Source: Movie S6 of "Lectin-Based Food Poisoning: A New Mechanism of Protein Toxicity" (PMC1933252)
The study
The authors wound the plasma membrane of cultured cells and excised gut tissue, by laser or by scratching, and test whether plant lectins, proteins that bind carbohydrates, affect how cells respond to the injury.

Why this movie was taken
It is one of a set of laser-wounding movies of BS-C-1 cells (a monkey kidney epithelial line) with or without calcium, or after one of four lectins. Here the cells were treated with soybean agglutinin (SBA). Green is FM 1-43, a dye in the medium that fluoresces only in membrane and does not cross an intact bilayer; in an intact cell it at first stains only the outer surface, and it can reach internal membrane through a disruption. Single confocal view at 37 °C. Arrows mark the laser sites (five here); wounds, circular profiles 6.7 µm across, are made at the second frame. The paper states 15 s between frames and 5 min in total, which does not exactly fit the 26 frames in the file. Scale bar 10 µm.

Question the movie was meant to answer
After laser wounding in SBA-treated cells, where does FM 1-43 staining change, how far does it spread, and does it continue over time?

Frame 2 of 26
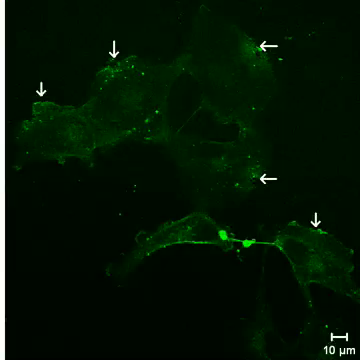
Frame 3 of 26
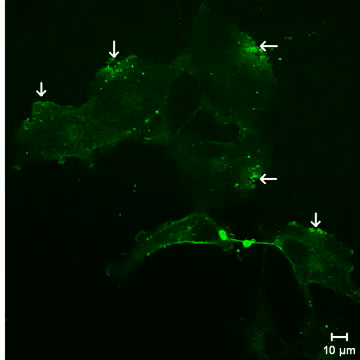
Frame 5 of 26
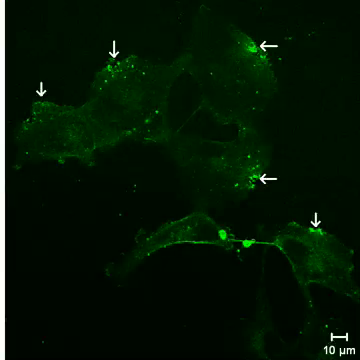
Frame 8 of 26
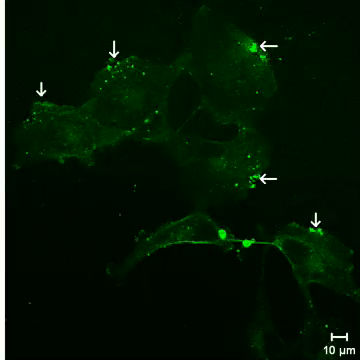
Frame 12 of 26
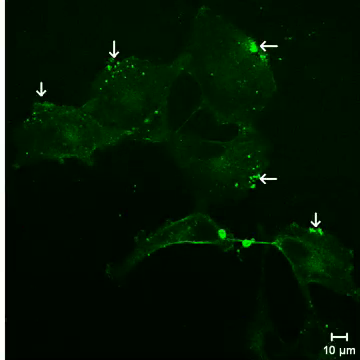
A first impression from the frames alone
Early haze and dark lesion give way to a solid plug-like mass at the margin. Frames: stain around a small dark gap in frame 2 becomes a wide textured haze in frame 3. The near haze then fades while a ring-like structure forms and fills in by about frame 8, leaving a compact mass at the edge through frame 12. Established knowledge: vesicle fusion, exocytosis and cortical contraction all act near membrane wounds. Inference: the cell may be gathering stained membrane into a persistent plug. Dye loading in place, or a lesion rim closing in the optical section, could look the same.

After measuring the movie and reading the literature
Dye haze at a wound leaves bright clumps
At one of five laser wounds the early dye haze fades while two bright clumps build up on either side of a dim gap; this fits the ordinary 'hot spot' left in a cell that has resealed, and no inward movement of stained membrane could be measured.

The test needed for the first reader's interpretation, inward movement of stained membrane, came out negative; myosin, exocytosis and organelle identity cannot be tested in this movie.

FM 1-43 lights up membrane it can reach. When a wound reseals, supply of dye to the inside stops, and a local stained patch is left. At the upper right wound the coarse sequence is real: a dark spot in frame 2, a haze in frame 3, and then a mass whose connected bright area grows from 10 to 41 pixels by frame 12. The haze fades, but modestly and mostly after frame 12.

The details change the story. The ring that fills is a pocket about 1 µm wide inside the mass. The original lesion lies elsewhere and stays dim. Two masses flank it, and the second brightens until about frame 20-24. In this plane, therefore, no plug is seen across the hole; other planes are unknown.

Did the cell gather membrane? Block matching of the haze found no displacement in 24 of 28 matches and only scattered one-pixel shifts in the rest, although it recovered an imposed shift at all seven positions. Compression may pin weak texture, and aggregation below a pixel remains possible. Gain and loss match within 12 pixels, but not at the other S6 or S1 sites, and they do match at several sites without a mass. Balance is therefore no evidence of transfer.

What does repeat is fading of the surrounding haze: 21 of 25 early-responding wounds in the movies described as resealed (S1, S5, S6), against 0 of 30 in the failed-repair movies (S2, S3, S4). The large mass is less common: 1 of 5 wounds with SBA, 3 of 7 in the calcium control and 0 of 13 with UEA. It is thus neither special to SBA nor the usual outcome of resealing. Brightness alone is not specific either, since cells that fail to reseal also fill with bright stain.

The paper calls local stain a hot spot and treats it as successful repair, and Figure 2a shows SBA dye entry flattening. Figures 1 and 3 show other experiments. The nearest outside result is a lasting FM1-43 membrane plug in wounded Dictyostelium; compact caps are known in muscle, while endothelial and HeLa work argues against organelle recruitment and contractile arrays.

I judge this an ordinary hot spot with dye retention and in-place brightening. What is left is the two-lobed shape in one cell, with its cause untested.

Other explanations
1. Active gathering of stained membrane into a plug (about 7%). Tests needed: inward movement, and local loss matching gain. Movement test came out against it: block matching of the haze gave zero displacement in 24 of 28 matches from f3 to f12 and 1 px without common direction in the other 4; the same method recovered an imposed 3,-2 px shift at 7 of 7 positions. Video compression can pin faint texture, and movement below 1 px or within mass A is not excluded. Punctum nearest the mass moved about 1 px, not toward it. Balance test: gain and loss match here (4224 / 4110) but at 0 of the other 4 S6 sites and 0 of 7 S1 sites; 3 S5 sites with no compact mass and 1 S4 failed site also match, so balance does not show transfer. Myosin, actin, exocytosis: untestable here.
2. In-place loading or brightening of already exposed membrane (about 50% as contributor, compatible with the main reading). For: no haze motion; peak of A stays fixed within 1-2 px from f3. Against as sole cause: near haze fades meanwhile.
3. Lesion rim closing in the section (about 10%). Against: the gap is not filled in this plane. Other planes not seen.
4. Margin retraction or folding (about 15% as contributor). For: A and B lengthen along the margin late. Not separately measured.
5. Drift, focus, bleaching or display as the whole cause (about 3%). Against: opposite changes in neighbouring pixels with stable references. Local focus change cannot be excluded in a single plane.

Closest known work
Nearest: PMC7226253 (opened, passages), Dictyostelium laser wounds: FM1-43 spreads, and some remains as a persistent bright spot read as a Ca2+-dependent membrane plug. Same: local, lasting FM spot. Differs: amoeba, seconds, no two masses flanking a gap.
PMC1933252 (source, opened): names the hot spot in these cells; does not describe its changing shape.
PMC7409186 (opened, passages): compact membrane material and annexin-A6 cap in laser-wounded human myotubes. Differs: muscle, annexin and electron microscopy evidence.
PMC10161044 (opened, passages): in HUVEC labelled organelles were not recruited to the wound; against a large gathered patch.
PMC6636100 (opened, passages): HeLa wounds show actin polymerisation without contractile array; against a purse string.
PMC11398502 (not opened; abstract opening only): scab-like annexin structure.
Left as new: only the two-lobed form beside an unfilled gap, in one cell.

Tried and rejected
Matched gain and loss as proof of transfer: rejected, not repeated at other hot spots and present at sites without one. Bright area alone as the signature: rejected, it also marks all S3 and S4 wounds as they fill. Inward flow: not found, with a working positive control. Ring equals lesion: rejected. The 'through gap' profile of a check is contaminated by the burnt-in arrow and was not used. A check printout was truncated for S3-S4 and counted one S1 wound twice; a check replaces it with all six movies and merged sites. My first draft said S2 ring stain rose two- to threefold in most cells; the measured range by f24-f26 is about 1.6 to 3.4-fold.

